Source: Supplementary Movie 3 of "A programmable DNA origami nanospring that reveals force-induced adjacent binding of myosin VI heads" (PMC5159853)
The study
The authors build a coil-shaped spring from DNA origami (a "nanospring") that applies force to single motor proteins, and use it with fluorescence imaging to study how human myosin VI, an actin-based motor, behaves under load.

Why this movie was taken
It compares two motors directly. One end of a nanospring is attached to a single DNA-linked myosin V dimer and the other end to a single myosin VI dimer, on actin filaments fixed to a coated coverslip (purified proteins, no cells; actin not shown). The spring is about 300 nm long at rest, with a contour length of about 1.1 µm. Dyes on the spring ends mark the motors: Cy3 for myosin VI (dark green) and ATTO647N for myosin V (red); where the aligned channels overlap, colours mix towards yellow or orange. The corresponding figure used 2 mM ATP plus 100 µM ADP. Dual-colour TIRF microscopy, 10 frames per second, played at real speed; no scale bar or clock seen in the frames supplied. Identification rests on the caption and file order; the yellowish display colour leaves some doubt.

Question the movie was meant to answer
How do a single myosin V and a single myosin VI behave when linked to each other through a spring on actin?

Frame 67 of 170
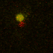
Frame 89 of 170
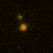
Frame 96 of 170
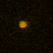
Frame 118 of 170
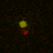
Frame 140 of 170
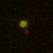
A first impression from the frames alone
Myosin V veers off line as the spring tightens, and its long holds coincide with the veer. Seen: with the spring short, myosin V leaves nearly along the pair's first path (25-29, 54-58, 102-112). In both long tugs its later gains are oblique, and the motor-to-motor axis turns from about 8-14 degrees to about 22-25 degrees by my eye estimate. At the same distance along the track, myosin V in 87 lies about 0.15 spot width to the side of its place in 58. The slips at 31-32, 38-39, 58-59 and 95-96 come before or without the full veer. Inference: myosin V may have changed side, protofilament or neighbouring filament, and so changed its grip. This could help explain why it slips at short gaps yet later holds for seconds at gaps similar to or wider than those of earlier slips. Stage drift is unlikely in the second tug because myosin VI stays put. The late myosin V spot is dim, so its centroid is uncertain.

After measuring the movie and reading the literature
Myosin V drifts sideways late in tug-of-war
In both long tugs of one motor pair, the myosin V end of the spring moves about 80-115 nm sideways, but nothing shows that this makes it hold longer, and the cause (perhaps a bent or second actin filament) is untested because the actin was not imaged.

Not testable here: the actin was not imaged, and there is one V-VI pair. The cause of the sideways move, and any effect on grip, are therefore untested.

A single myosin V and a single myosin VI, tied by a DNA spring, pull against each other. In 2 of 2 long tugs of this pair the myosin V end leaves the line of travel. It goes from about -0.5 to 1.1 px in the first tug and from 0.7-1.0 to 2.6 px in the second, some 80-115 nm at 74 nm per pixel. Averaged-image centroids agree, planted spots are recovered with at most 0.04 px sideways bias, and myosin VI barely moves. In the first tug the offset is the most extreme of six groups of frames at the same place along the track, which on its own is weak.

Several parts of the finding fail. The axis angle is inflated by a colour offset, and in Movie 2 it follows spring length alone. One of the four slips, at frame 31, comes after the same kind of veer at the same place as frames 107-114. The plateaus begin before much of the veer, and both holds are at the largest gaps. Two holds and four slips cannot separate veer from gap and time, and the holds appear to end with myosin VI, not myosin V. The link to firmer holding is not supported.

My best guess is a track that is not one straight line: a bend or second filament near the far end, perhaps a neighbouring lane in the first tug. The second tug is fitted better by three jumps than by a ramp, but that was chosen after the fact. Against this guess, the authors say both motors used the same filament, and when myosin VI lets go at 88-89 part of the offset disappears. That drop is 0.63 px from the last five frames but only 0.28-0.40 px from earlier or whole-hold windows. It would suit a track or linker that bends under load. The second release cannot be measured. Movie 5, with myosin VI alone pulling, shows no creep in its long stall.

Fig 3a appears to plot this event on one axis only; Fig 2 and the supplement text add no sideways data. The nearest paper opened reports myosin 5a side-stepping between neighbouring filaments. What remains new is a sideways move in one spring-loaded pair, mechanism open. Imaging the actin and fitting many pairs in two dimensions would settle it.

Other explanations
1) Actin segment or free end bends under the inward pull (about 17%). FOR: offset only at large gaps; partial return at 1 of 1 measurable release (0.28-0.63 px); estimated buckling length at 1 pN 725 nm pinned or 363 nm free end, against gaps of about 700-780 nm (standard rigidity, force read from the Fig 2e/3c axes). AGAINST: the drop more than halves if the whole hold is used; actin is held by biotin-neutravidin; Movie 5 at a comparable spring stretch shows no creep.
2) Linker or spring-end geometry (about 15%): load pulls the dye back, release frees it. FOR: about 1 px forward jump at release. AGAINST: a pull along the spring cannot alone give 115 nm sideways at nearly constant gap (inference).
3) Side or protofilament change (about 8%): too small for tug 2; could contribute to tug 1, whose pass-to-pass scatter is already -0.31 to 0.37 px.
4) Localisation, cross-talk, registration or drift (about 10%): second method agrees; planted spots show at most 0.04 px lateral bias; myosin VI returns to the same lateral at 24-26 and 98-105 (0.82, 0.84); paper gives registration error below 7 nm. Does explain part of the angle change. No stationary fiducial is in this movie.

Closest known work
NEAREST: PMC3777900 (opened in part): single myosin 5a side-steps to adjacent filaments on fascin-actin rafts, about one step in seven, and cites filament switching in bundles. Same: myosin V lane change. Differs: no opposing motor, no spring load, ordered rafts. What is left as new: only that a sideways move of the myosin V end is seen during two long tugs of one spring-linked V-VI pair; mechanism open.
PMC5461480 (opened in part): myosin Va teams on liposomes turn at intersections (33%). Differs: about ten motors, suspended actin.
PMC4377546 (opened in part): V and VI on DNA scaffolds. Same motors; differs: teams, passages concern direction and flux.
PMC3545444 (opened in part): myosin II filaments buckle and break actin. Differs: motor and much larger force.
PMC13016605 (opened in part): nanospring on KIF1A, spring angle used to tell attached from detached. Differs: kinesin; no sideways creep in the passages read.

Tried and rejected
Axis angle as the measure: rejected, colour offset and length both change it. Frame-level p value of a check: rejected for autocorrelation; by groups of frames it is 1 of 6. Drift: unlikely, myosin VI steady. Cross-talk, overlap and dim-spot bias: planted-spot test shows at most 0.04 px lateral, averaged centroids agree. One fixed curve for everything: does not fit tug 1. Veer as cause of holding: not supported. Snap-back by half: narrowed to 0.28-0.63 px. Snap-back at 170: dropped, red too dim. Discrete jumps in tug 2: favoured but post hoc.

